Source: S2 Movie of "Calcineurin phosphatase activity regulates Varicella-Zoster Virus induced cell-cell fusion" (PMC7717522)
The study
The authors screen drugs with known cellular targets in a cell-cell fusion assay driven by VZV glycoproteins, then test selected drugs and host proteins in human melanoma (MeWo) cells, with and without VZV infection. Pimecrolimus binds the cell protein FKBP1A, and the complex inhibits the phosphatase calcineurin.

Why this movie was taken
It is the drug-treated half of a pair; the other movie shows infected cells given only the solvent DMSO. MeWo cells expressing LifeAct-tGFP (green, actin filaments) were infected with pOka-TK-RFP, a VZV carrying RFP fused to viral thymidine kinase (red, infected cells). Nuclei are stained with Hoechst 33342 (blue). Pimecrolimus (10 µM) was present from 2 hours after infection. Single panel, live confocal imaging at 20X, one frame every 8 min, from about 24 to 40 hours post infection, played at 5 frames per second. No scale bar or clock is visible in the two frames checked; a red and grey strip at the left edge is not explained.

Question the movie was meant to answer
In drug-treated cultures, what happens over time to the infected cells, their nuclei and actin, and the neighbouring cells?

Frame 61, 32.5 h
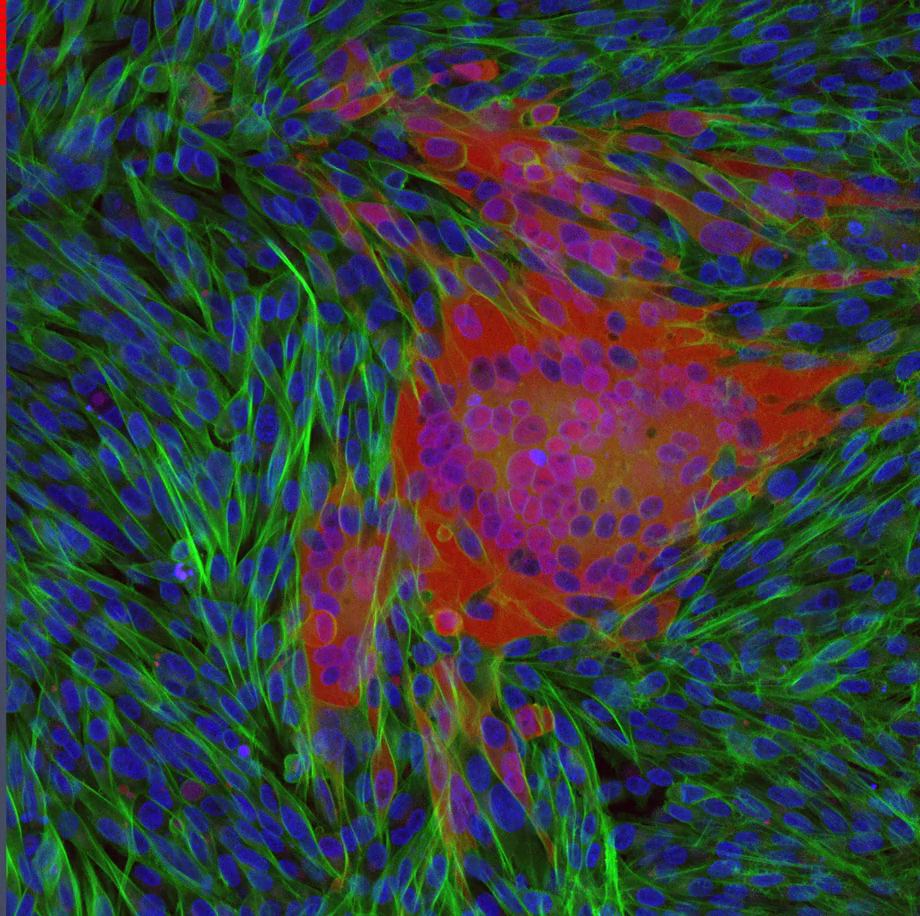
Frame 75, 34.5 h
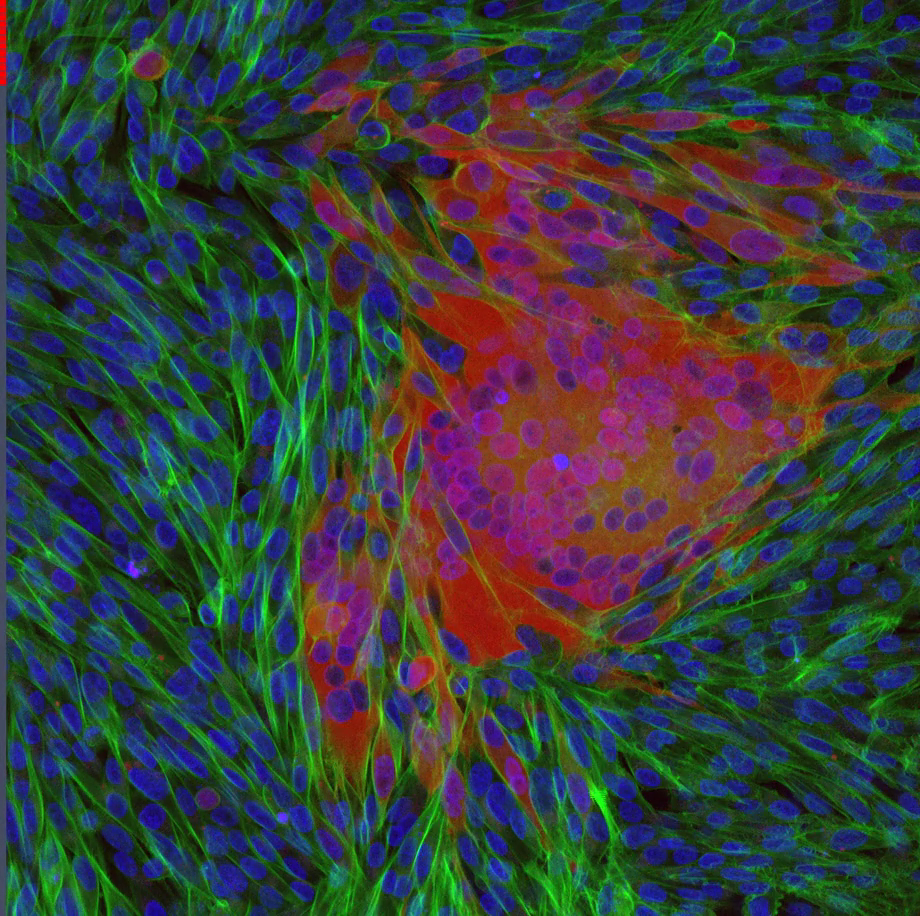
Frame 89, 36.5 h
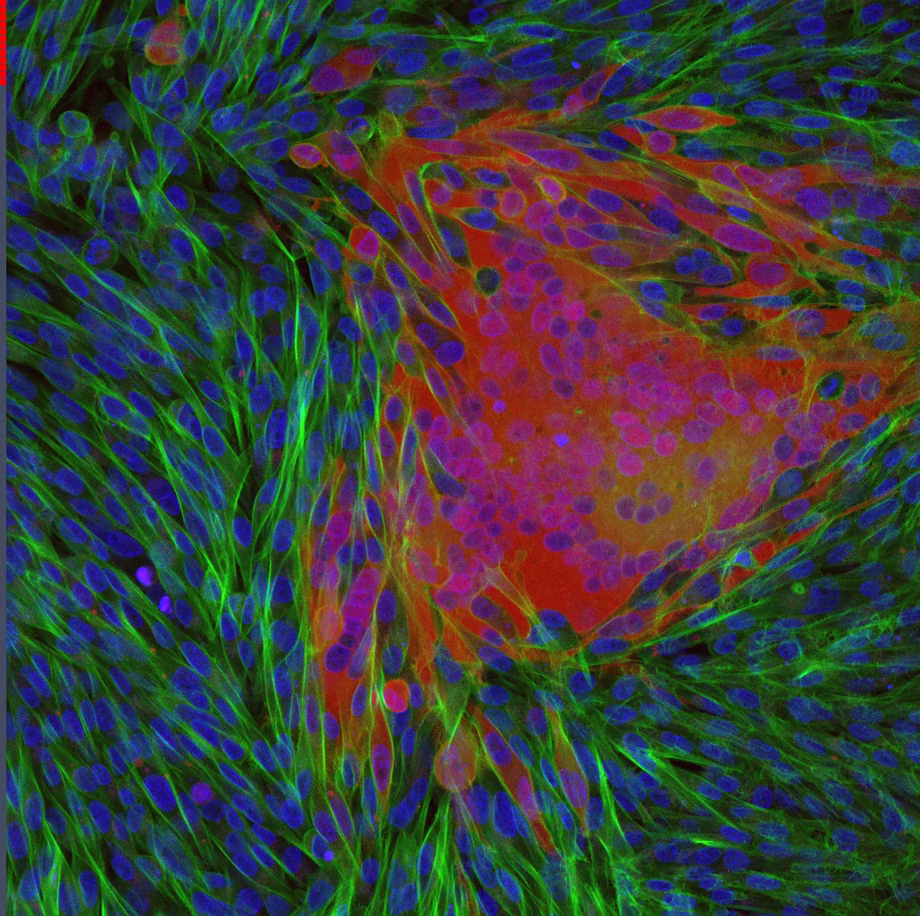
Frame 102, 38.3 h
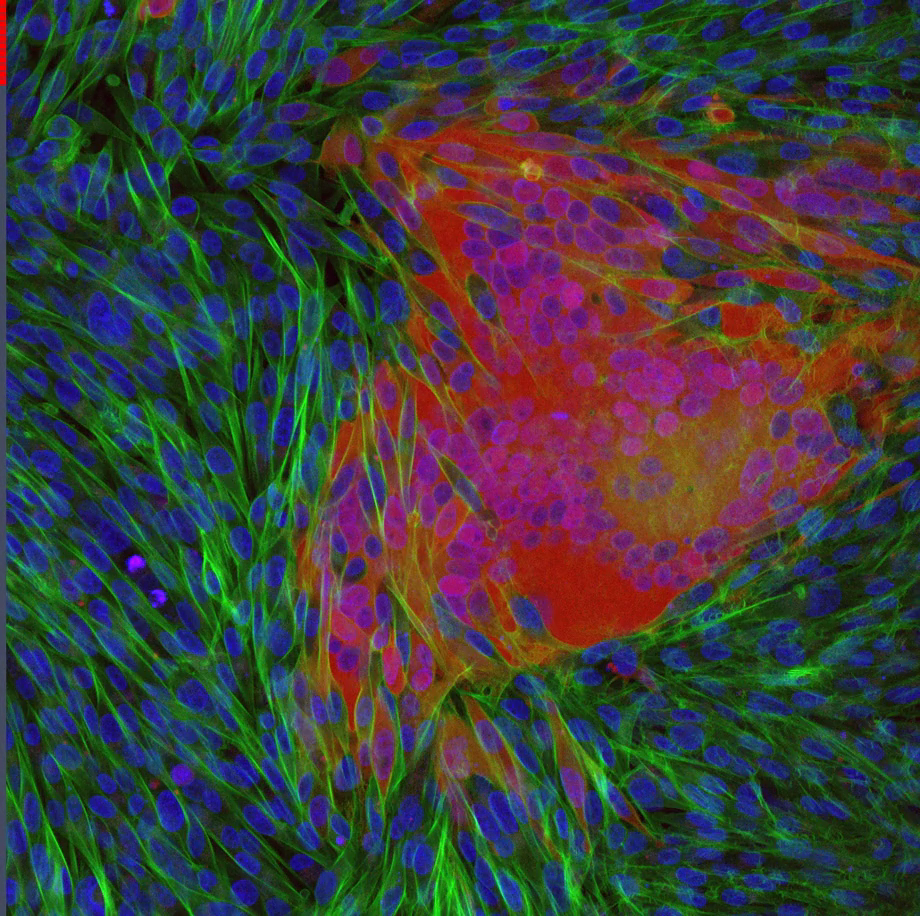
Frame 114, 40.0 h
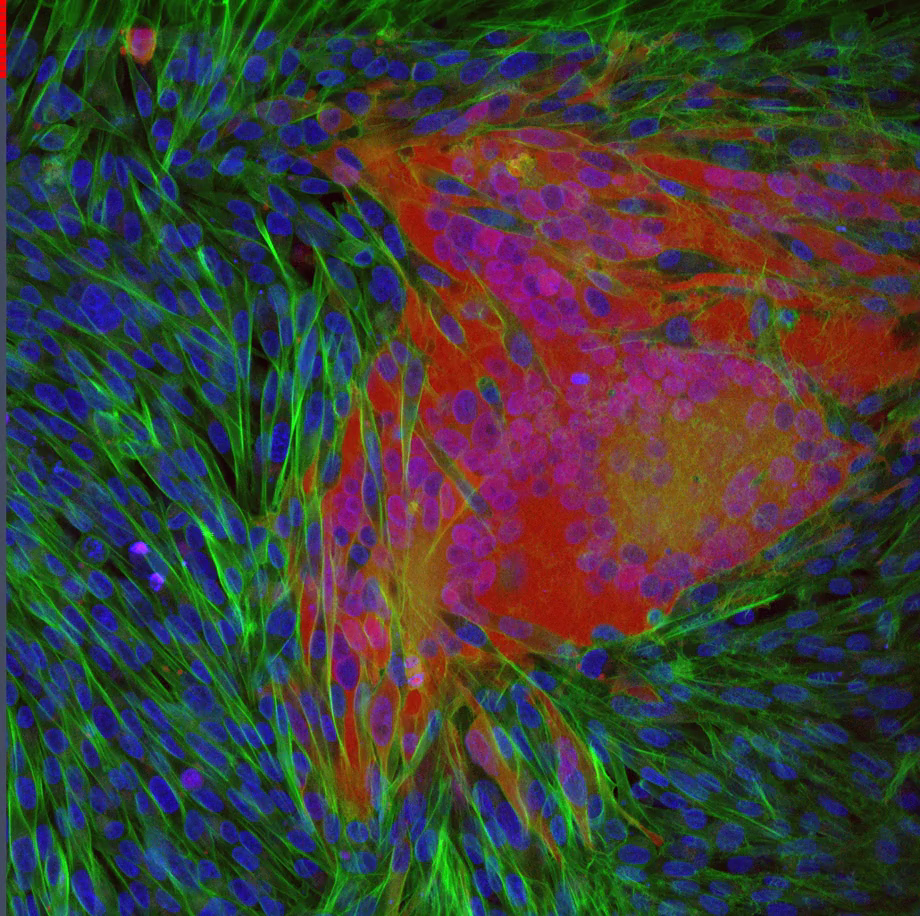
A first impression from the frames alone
One syncytium holds two nucleus-poor zones of opposite composition: a LifeAct-rich core and a TK-RFP-rich, LifeAct-poor pocket. Seen: from about 36 h the core has a diffuse, granular LifeAct signal. A few nuclear diameters away, a smooth pocket is dominated by TK-RFP with little LifeAct. The two zones coexist and both persist or enlarge to 40.0 h with no actin border drawn around either. Established: small soluble proteins usually mix across cytoplasm within minutes, and abrupt TK-RFP filling of captured neighbours here shows that TK-RFP can move fast. Inference: hours of contrast imply unequal binding or volume exclusion. The core may be packed with organelles and a fine actin mesh, while the pocket is a cytosol-rich reservoir. The syncytium would then have regional cytoplasmic specialisation rather than being one mixed bag. Thickness or focus could change both signals but would not easily change them in opposite directions.

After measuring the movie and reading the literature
Giant virus-fused cell shows two unlike cytoplasm zones
In the one drug-treated giant cell filmed, an area rich in an actin probe and a smooth area poor in it lie side by side for over two hours, but the smooth area also forms without the drug and much of the green contrast may come from above or below the plane of focus.

First, the limits. No z-stack, inert fluorophore, organelle stain or replicate syncytium exists here, so what the zones contain and why they differ is untested. The counts are one syncytium with drug and one without.

Varicella-zoster virus fuses melanoma cells into giant cells with a shared cytoplasm. In the pimecrolimus movie a diffuse LifeAct haze appears among the clustered nuclei by about 30 h and grows into a broad, nucleus-poor core by 40 h. Beyond a belt of nuclei lies a smooth pocket with little LifeAct. In frames 95-114 the core has 3.3 times the pocket's green but only 14% less red, and the signals oppose each other in smooth cytoplasm (r = -0.75 to -0.91). The pocket is not constant: it shrank to about 1000 px at frame 84 and regrew.

Part of the contrast is probably optical. A section near the actin-rich surface gains green and loses cytosolic red, contrary to the first reader's argument, and red does fall when the core looks granular. Choosing nuclei by position, green over nuclei is 63 inside the core and 33 outside, against 84 and 43 in the cytoplasm around them. So about three quarters of the green excess also lies over nuclei. A smaller in-plane part survives: the step from nucleus to cytoplasm is 19.0 inside (19 of 20 detections) and 7.2 outside, with a wide spread. Core green also stays steady through the focal changes.

The DMSO movie shows that the pocket is ordinary. At matched infected area its pocket share is larger than with drug (8.7-10.5% against 2.5-5.1%), while its core share is smaller (0-1.1% against 3.0-5.3%). With one syncytium each, at different ages, this does not show a drug effect.

The paper's figures contain much of the layout. Fig 6A shows an olive area with drug and a smooth red area in DMSO at 30 hpi; Fig 5A shows, without drug, a ring of nuclei round a GFP-bright, nucleus-free centre. The text describes neither. What is left as new is the measured pairing and time course to 40 h.

I favour ordinary zoning: nuclei round a crowded centre, clearer cytosol in spread margins. The crowding is inferred. Near-uniform TK-RFP suggests a mostly mixed soluble cytosol, and LifeAct, which binds actin, cannot show failure to mix. A z-stack with an inert fluorophore would decide it.

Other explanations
1. Height and optical section (about 35%, raised after): near-cortex sampling, or actin-bearing material above or below the core, raises green and lowers red together; the first reader's argument that focus or thickness could not easily do this is wrong. For: about three quarters of the green excess lies over nuclei too; blue haze in the core does not fall with distance from nuclei (33 to 31 in core, 32 to 12 in pocket); granular texture at frames 91, 105, 114; red falls as texture rises. Against: nuclei are dark holes in brighter green (19 of 20), and green is steady across focal states.
2. Active actin remodelling by virus or calcineurin inhibition (about 10%). For: at matched red area the core share is 3.0%, 3.2% and 5.3% with drug and 1.1%, 1.1% and 0% in DMSO. Against: 1 vs 1 syncytium, frames are not replicates, ages differ (frames 33-84 vs 69-114), and the drug syncytium has lower, not higher, pocket share (2.5-5.1% vs 8.7-10.5%).
3. Membrane between zones, two cells (about 3%): no actin line, but a thin membrane is not excluded at 20X.
4. Bleed-through, saturation or repeated frames (about 2%): no bulk saturation or repeats; simple bleed-through gives positive, not negative, correlation.

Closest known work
Nearest, opened: PMC7717522 (source). Same: Fig 5A ring of nuclei round a GFP-bright centre; Fig 6A olive area and smooth red area. Left as new: only the measured side-by-side contrast of the two zones, its time course to 40 h, and the pocket in DMSO.
PMC4038623 (opened by keyword): VZV gH mutants in melanoma cells with TGN and endosome stains; no two-zone cytoplasm in the passages returned.
PMC9390997 (opened by keyword): LifeAct marks mainly cortex, and RNA complexes are partly excluded from it; same exclusion principle, no syncytium.
PMC7759381 (abstract only): organelles and F-actin co-move in frog egg cytoplasm; analogy. PMC6397297 (abstract only): LifeAct itself can alter actin.
One guessed id for the group's gB-fusion paper with LifeAct cells was not in the collection; it remains unread.

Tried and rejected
Bulk saturation and repeated frames: rejected. Whole-field focus change as the whole cause: core green is steady and detrended green does not follow texture (r = 0.08); local height is not rejected. Onset at 36 h: rejected. Pocket as a drug effect: rejected, since DMSO has it, with a larger share at matched red area. Green-selected nuclei were replaced by position-selected nuclei, which weakened my reading. First correlation (about -0.5) included fibrous neighbours and was replaced. Late background estimates picked nuclei, so no background was subtracted. Red-area masks include neighbouring infected cells, so size matching is of infected area, not strictly of one syncytium.

